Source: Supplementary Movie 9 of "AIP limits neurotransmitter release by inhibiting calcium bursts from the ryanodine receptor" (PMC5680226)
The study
The authors use genetics, electrophysiology, electron microscopy and calcium imaging in C. elegans to ask what AIPR-1 does at synapses, and whether it is linked to the ryanodine receptor RYR-1, a channel that releases calcium from the endoplasmic reticulum.

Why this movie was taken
It is one of four conditions (wild type, aipr-1 RNAi, ryr-1 RNAi, both). Here ryr-1 is knocked down by RNAi in A-type motor neurons only. Acetylcholine motor neurons of the ventral nerve cord express the calcium sensor GCaMP6f (green, brighter when calcium rises). The young adult worm is glued down and not stimulated. Top: fluorescence image with an intensity scale (0 to 16383). Bottom: green intensity plotted against time (min:s), drawn as the movie runs; the measured region is not marked in the first and last frames. Recorded at 16 frames per second for 2 min. Scale bar 2 µm.

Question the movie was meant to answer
What spontaneous calcium changes, if any, occur in a motor neuron when ryr-1 is knocked down, and how often, how large and how long are they?

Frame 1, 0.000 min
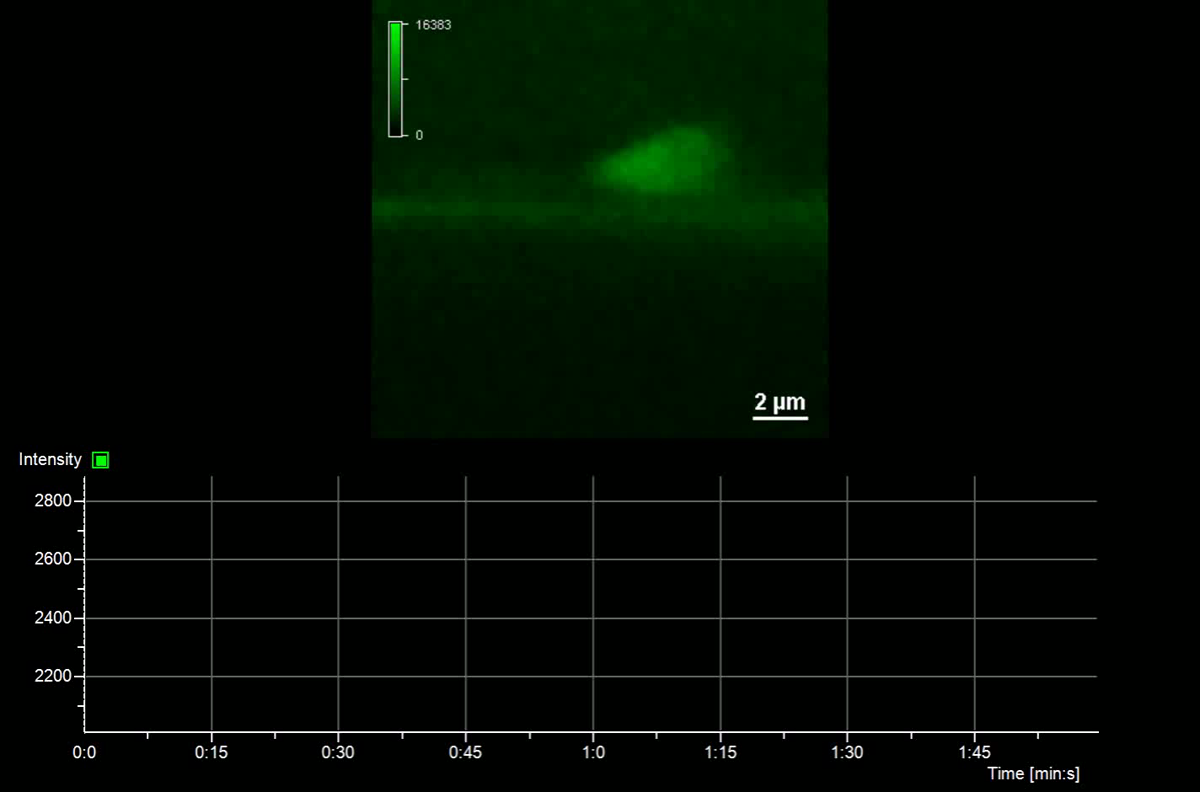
The cell in view is a cholinergic motor neuron of the ventral nerve cord, presumably A-type because ryr-1 is knocked down only in that class. Its GCaMP6f-filled cell body, about 5 µm long, tapers at one end, probably toward its process, and lies beside a fainter band that is most likely the cord's bundled neurites. Since other cholinergic neurons also express the sensor, that band cannot be assigned to this cell alone.

In other work, A-type motor neurons drive backward movement by releasing acetylcholine onto body-wall muscle. Calcium enters them through voltage-gated channels, and ryanodine receptors on the endoplasmic reticulum can amplify that entry by releasing stored calcium; pumps and exchangers then clear it. With RYR-1 reduced and no stimulus given, the recording asks how much spontaneous calcium activity remains. RNAi may leave some receptor, and other calcium sources should still work.

At this moment the soma fluoresces moderately and fairly evenly, far below the sensor scale's maximum, so a rise would be detectable. This fits a neuron near rest, but basal fluorescence depends on GCaMP6f expression as well as calcium, and the intensity trace has not begun. One frame cannot distinguish rest from a slow transient.

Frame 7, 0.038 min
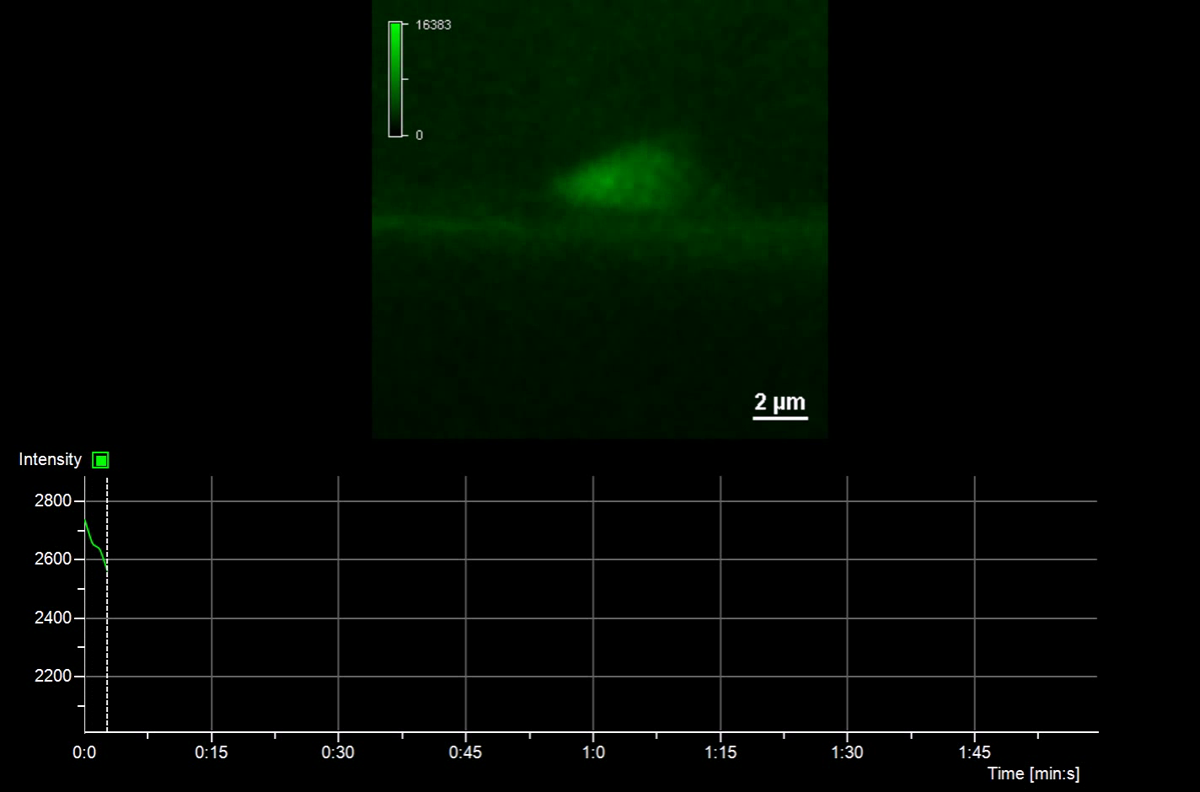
The motor neuron shows no spontaneous calcium rise in these first 2.7 s (plot clock). GCaMP6f intensity instead falls by about 6%, from roughly 2730 to 2570, dropping at first, easing briefly, then dropping again. The soma itself dims by about 14% over the surrounding background, and the cord fades by a similar or larger fraction, with no spreading or local calcium signal standing out. The plotted value fits the average over a wide fixed area, about 12 by 10 µm, that holds the soma, cord and surrounding tissue. It therefore dilutes any change in this cell.

Falling calcium is only one possible cause. Pumps and exchangers could be clearing the tail of a transient that began before recording, but its rise was not captured, and the cord's dimming shows that the loss is not confined to this cell. The soma also slides about 1.5 µm along the cord, and soma and cord shift sideways together, so the glued worm's body is probably moving slightly, perhaps through muscle contraction. Focus change and early bleaching of the sensor would dim both structures. The decline therefore cannot yet be counted as a calcium event or attributed to reduced RYR-1.

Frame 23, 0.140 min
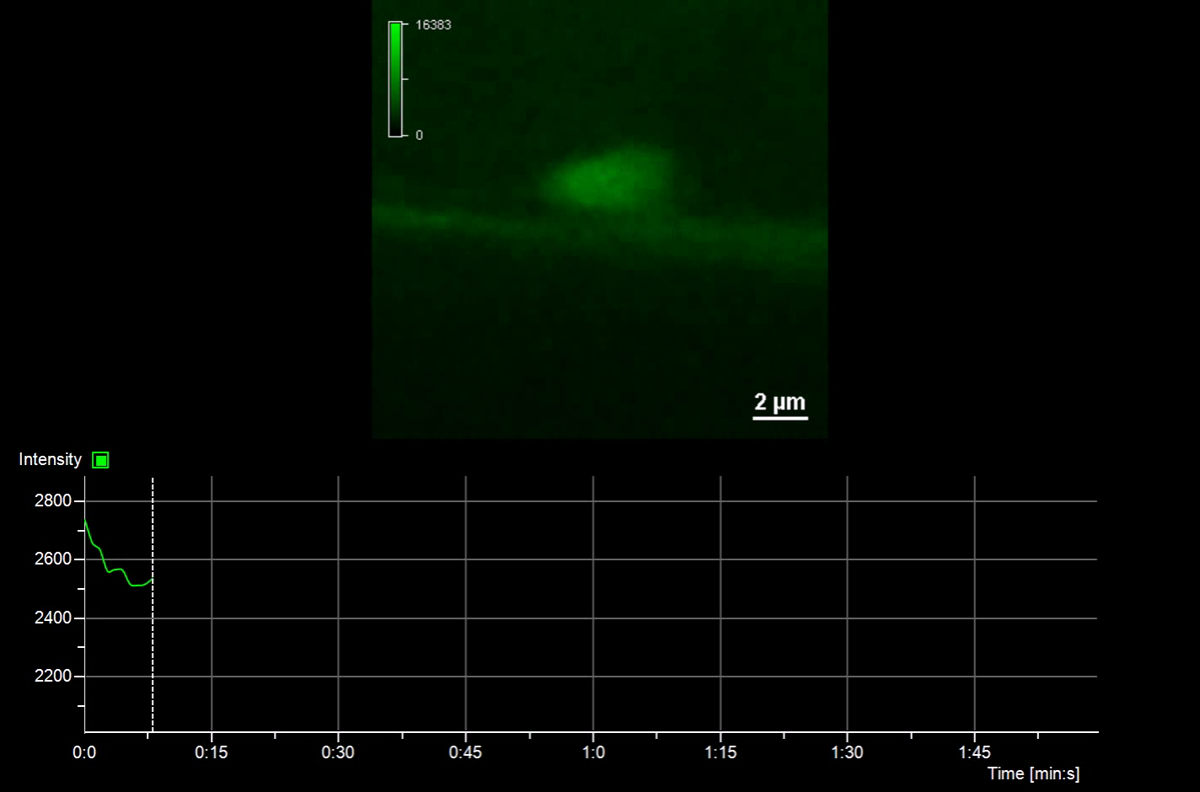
The motor neuron still produces no clear calcium transient by about 8 s (plot clock), and its GCaMP6f signal is settling rather than falling steadily. It pauses near 2565, steps down to about 2510 between roughly 4.5 and 6 s, holds, then recovers by only about 20 units. That upturn is smaller than the earlier wobbles, so it does not count as a calcium event. The soma stays evenly and moderately bright.

The slowing decline, now about 7–8% in total, would fit calcium clearance approaching a resting level, but early sensor bleaching could give a similar shape. The pauses and steps argue against smooth bleaching as the only cause. Movement is a plausible contributor: the cord gradually tilts, and the soma shifts and looks blunter at its tapered end, probably because the worm's body is bending or rolling slightly and changing the plane in focus. A quiet spell this short cannot yet be attributed to reduced RYR-1.

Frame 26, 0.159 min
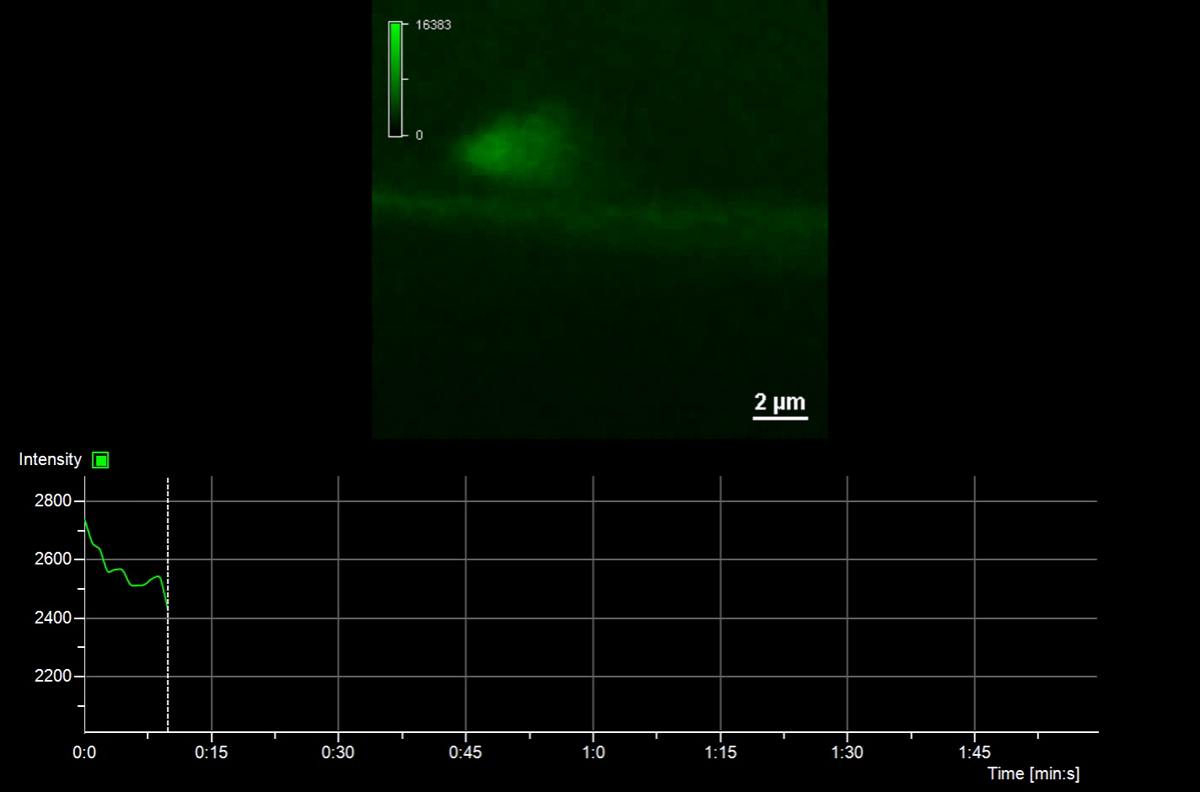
The motor neuron still fires no clear calcium transient, and the worm's body is now moving it much faster. In under 2 s (plot clock), the soma travels about 3.5 µm along the cord, most of its own length, and the gap between soma and cord widens slightly. The worm is probably contracting body-wall muscle and rolling or bending under the glue. This cell's activity need not be the cause, since many motor neurons drive those muscles.

The GCaMP6f trace creeps up to about 2540, then drops to about 2440 within roughly a second, so the earlier idea that the signal was settling toward a resting level no longer holds. Calcium clearance is an unlikely main cause, because no comparable rise came first. The soma's blunt end blurs while its tapered half stays brighter, and the cord dims and broadens too, which fits tissue tilting out of focus. The drop therefore says little about calcium or reduced RYR-1.

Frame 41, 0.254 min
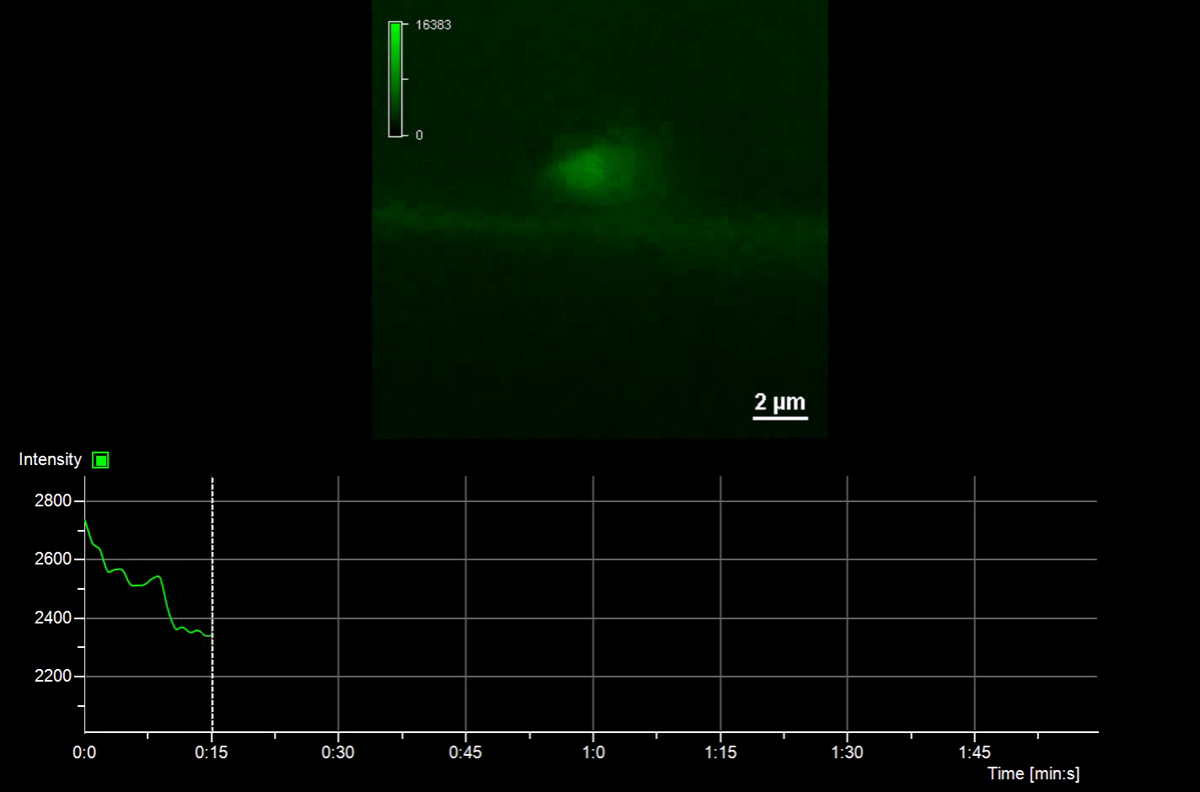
The motor neuron still shows no spontaneous calcium transient by 15 s (plot clock). Its GCaMP6f signal finishes the abrupt drop at about 2360 near 11 s, then holds almost level, wobbling down to about 2335, roughly 14% below the start. Smooth bleaching would not produce such a step followed by a near-plateau, though it may add to the slow decline.

The worm's body holds the soma nearly still until about 12 s, then carries it roughly 3 µm along the cord, blunt end leading. The trace fell further while the soma barely moved and stayed flat during this slide, so sideways displacement is an unlikely cause; the wide measured area keeps the cell inside it throughout. The brightest part of the soma holds its fluorescence, while the blunt half and the cord beyond it fade and stay blurred. Tissue tilting out of focus is therefore the likelier cause, because a fall in resting calcium should dim the whole soma and need not affect the cord, although a small fall cannot be excluded. Steady calcium entry and clearance could hold this level, but 15 quiet seconds cannot show what RYR-1 loss does.

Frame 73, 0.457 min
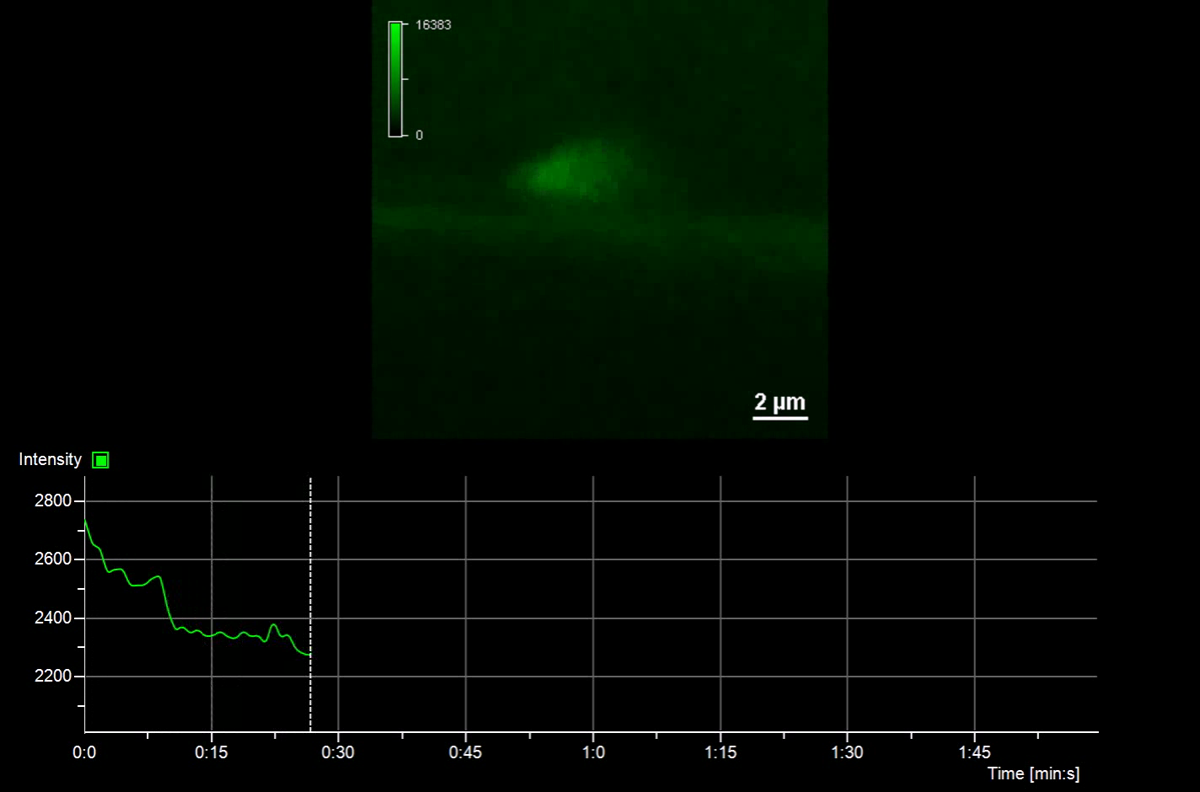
The motor neuron holds its GCaMP6f signal near 2330–2350 until about 21 s (plot clock), then shows its first brief upward deflection. The signal dips to about 2320, peaks near 2380 at 22–23 s and returns to about 2340 within roughly two seconds. This could be a small calcium influx cleared by pumps and exchangers, a duration GCaMP6f could report. It is only 2–3% of the plotted signal, which averages in much dim tissue. The soma itself brightens by about 9% over its surroundings in a single image, too little to see clearly by eye, and the cord hardly changes. I would count it as a candidate, not a calcium transient.

Between about 23 and 25 s, the worm's body carries the soma about 1 µm along the cord, tapered end leading, and shifts both sideways. The trace falls to about 2275 as the blunt end blurs again, which favours movement or defocus for this decline. However, the soma had sharpened earlier without any gain in signal, so focus need not be the only influence. Reduced RYR-1 cannot yet be linked to either change.

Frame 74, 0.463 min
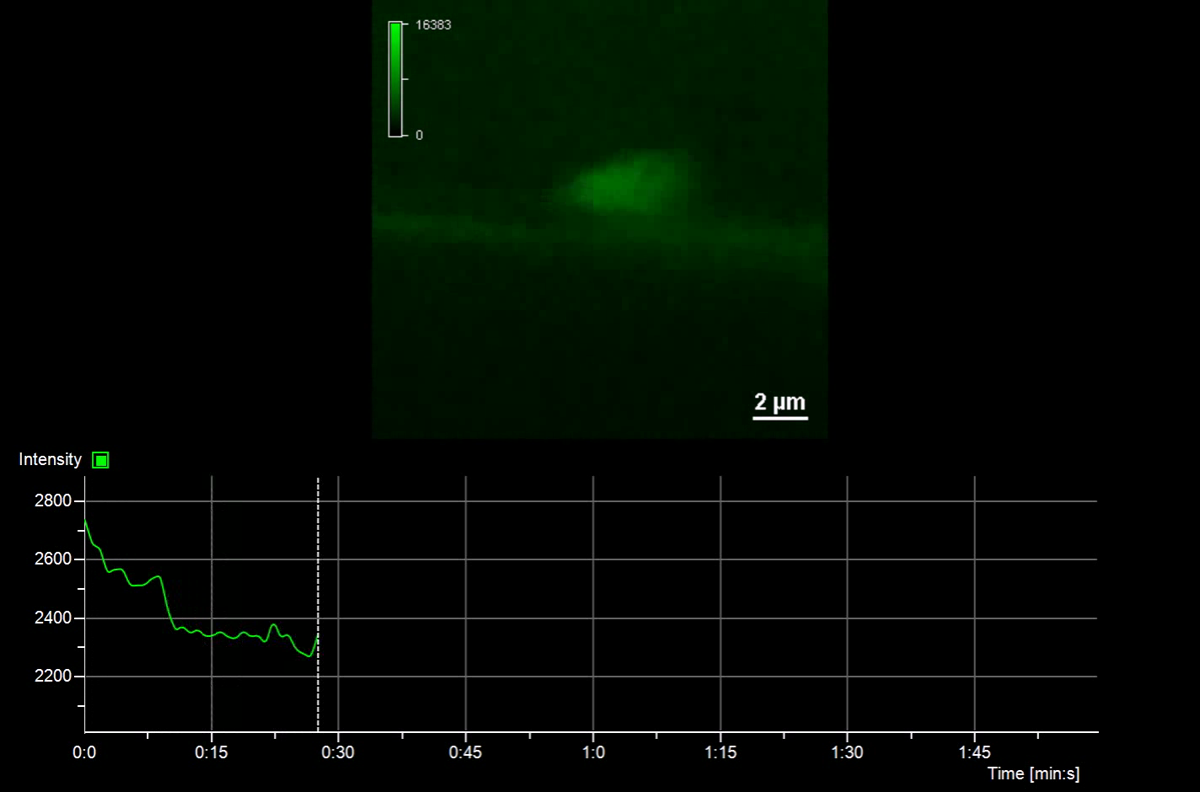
The worm's body jerks the motor neuron back along the cord, and its GCaMP6f signal rises at the same moment, so this upturn is not yet a convincing calcium transient. In roughly a second (plot clock), the soma travels about 2 µm, blunt end leading, and moves slightly closer to the cord. The trace turns up from about 2270 to 2335, only some 3%, and merely regains its level of a few seconds earlier.

The blunt end regains a clear outline and the fluorescence evens out across the soma, rather than the whole cell flaring. That fits tissue returning toward the focal plane, probably as body-wall muscle contracts or relaxes. A small calcium influx accompanying the movement remains possible, since motor neurons drive those muscles, but the two cannot be separated here. Because movement can accompany a rise this size, the similar candidate at 22–23 s becomes less persuasive as evidence of calcium entry. Whether the signal peaks and decays is still unknown.

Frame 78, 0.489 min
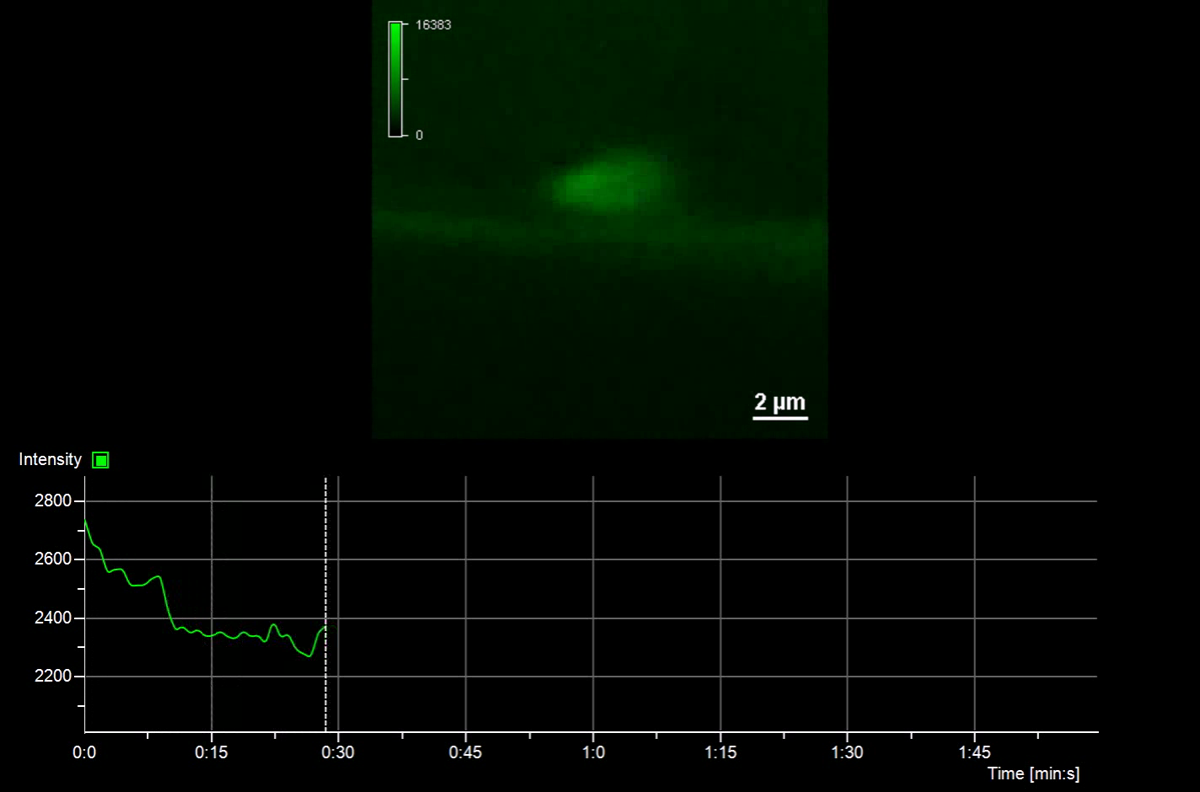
The motor neuron's GCaMP6f signal keeps rising, but more slowly, from about 2335 to 2370 by 28–29 s (plot clock). The upturn now totals about 4% above its low near 26–27 s. In this last second the soma brightens by about 12% over its surroundings, in both halves, while the cord gains less. The plotted signal only matches the small peak at 22–23 s and has not yet decayed, so it remains a candidate calcium rise rather than a transient.

The worm's body has reversed direction and carries the soma about 0.7 µm along the cord, tapered end leading, while the blunt end softens again. The signal therefore climbs through a reversal and renewed blurring, so the return to focus I favoured earlier cannot explain the whole rise. A modest calcium influx, perhaps through voltage-gated channels or residual RYR-1, is somewhat more plausible. Tilt could still contribute, however, and the images and plot advance only about once a second, hiding the exact order of movement and rise.

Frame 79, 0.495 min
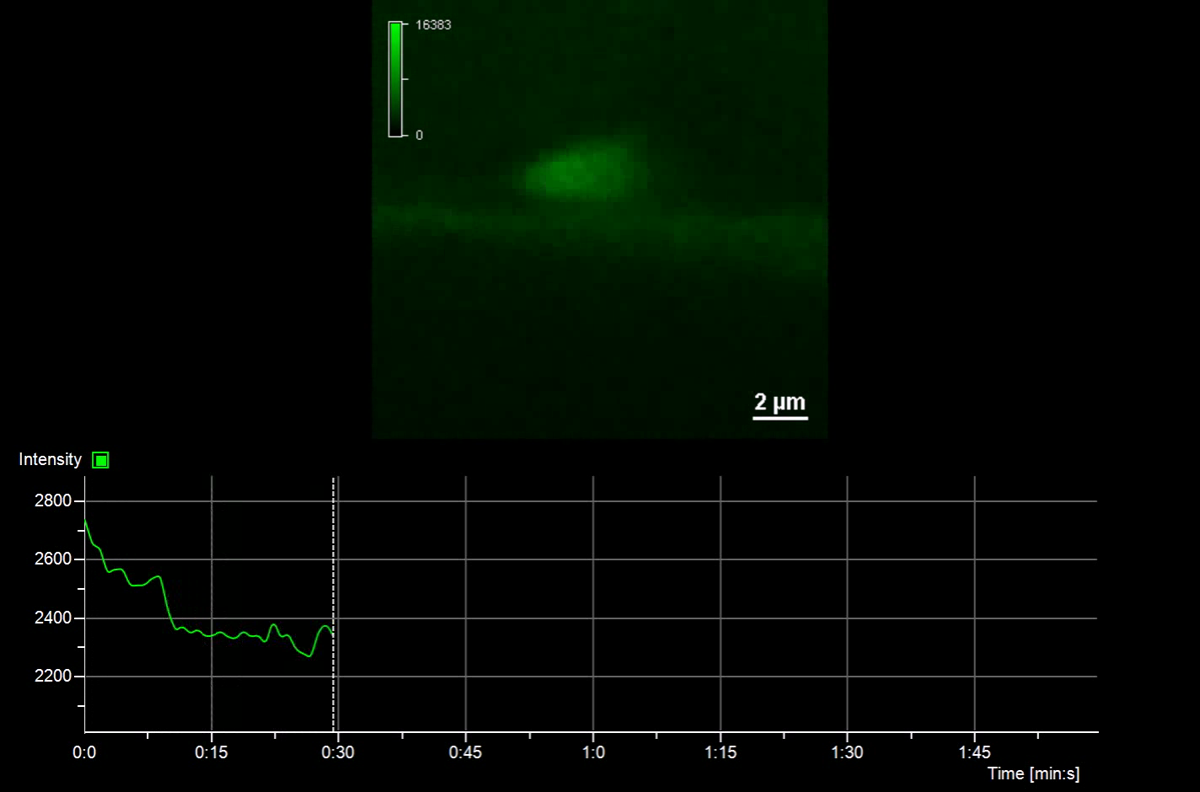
The motor neuron's small GCaMP6f rise has now peaked and begun to reverse. The signal tops out near 2375 at about 28.5 s (plot clock) and slips to about 2340 a second later, giving back roughly a third of its climb. A peak followed by decline is what a brief calcium influx cleared by pumps and exchangers would produce, and its height resembles the 22–23 s candidate. The rise is about 4–5% of the plotted signal and about 17% for the soma over its surroundings, of which the soma has already lost nearly half. That is still modest, and the fall is incomplete.

The worm's body meanwhile carries the soma a further 1.2 µm or so along the cord, tapered end leading, and slightly away from the cord. The blunt end looks more compact and better outlined as the signal falls, so simple loss of focus does not readily explain the decline. Movement remains a confounder, however, because both the rise and the fall accompany it, and the cord beyond the blunt end brightened and dimmed with the soma. I would keep this as a second weak candidate, with no inference yet about reduced RYR-1.

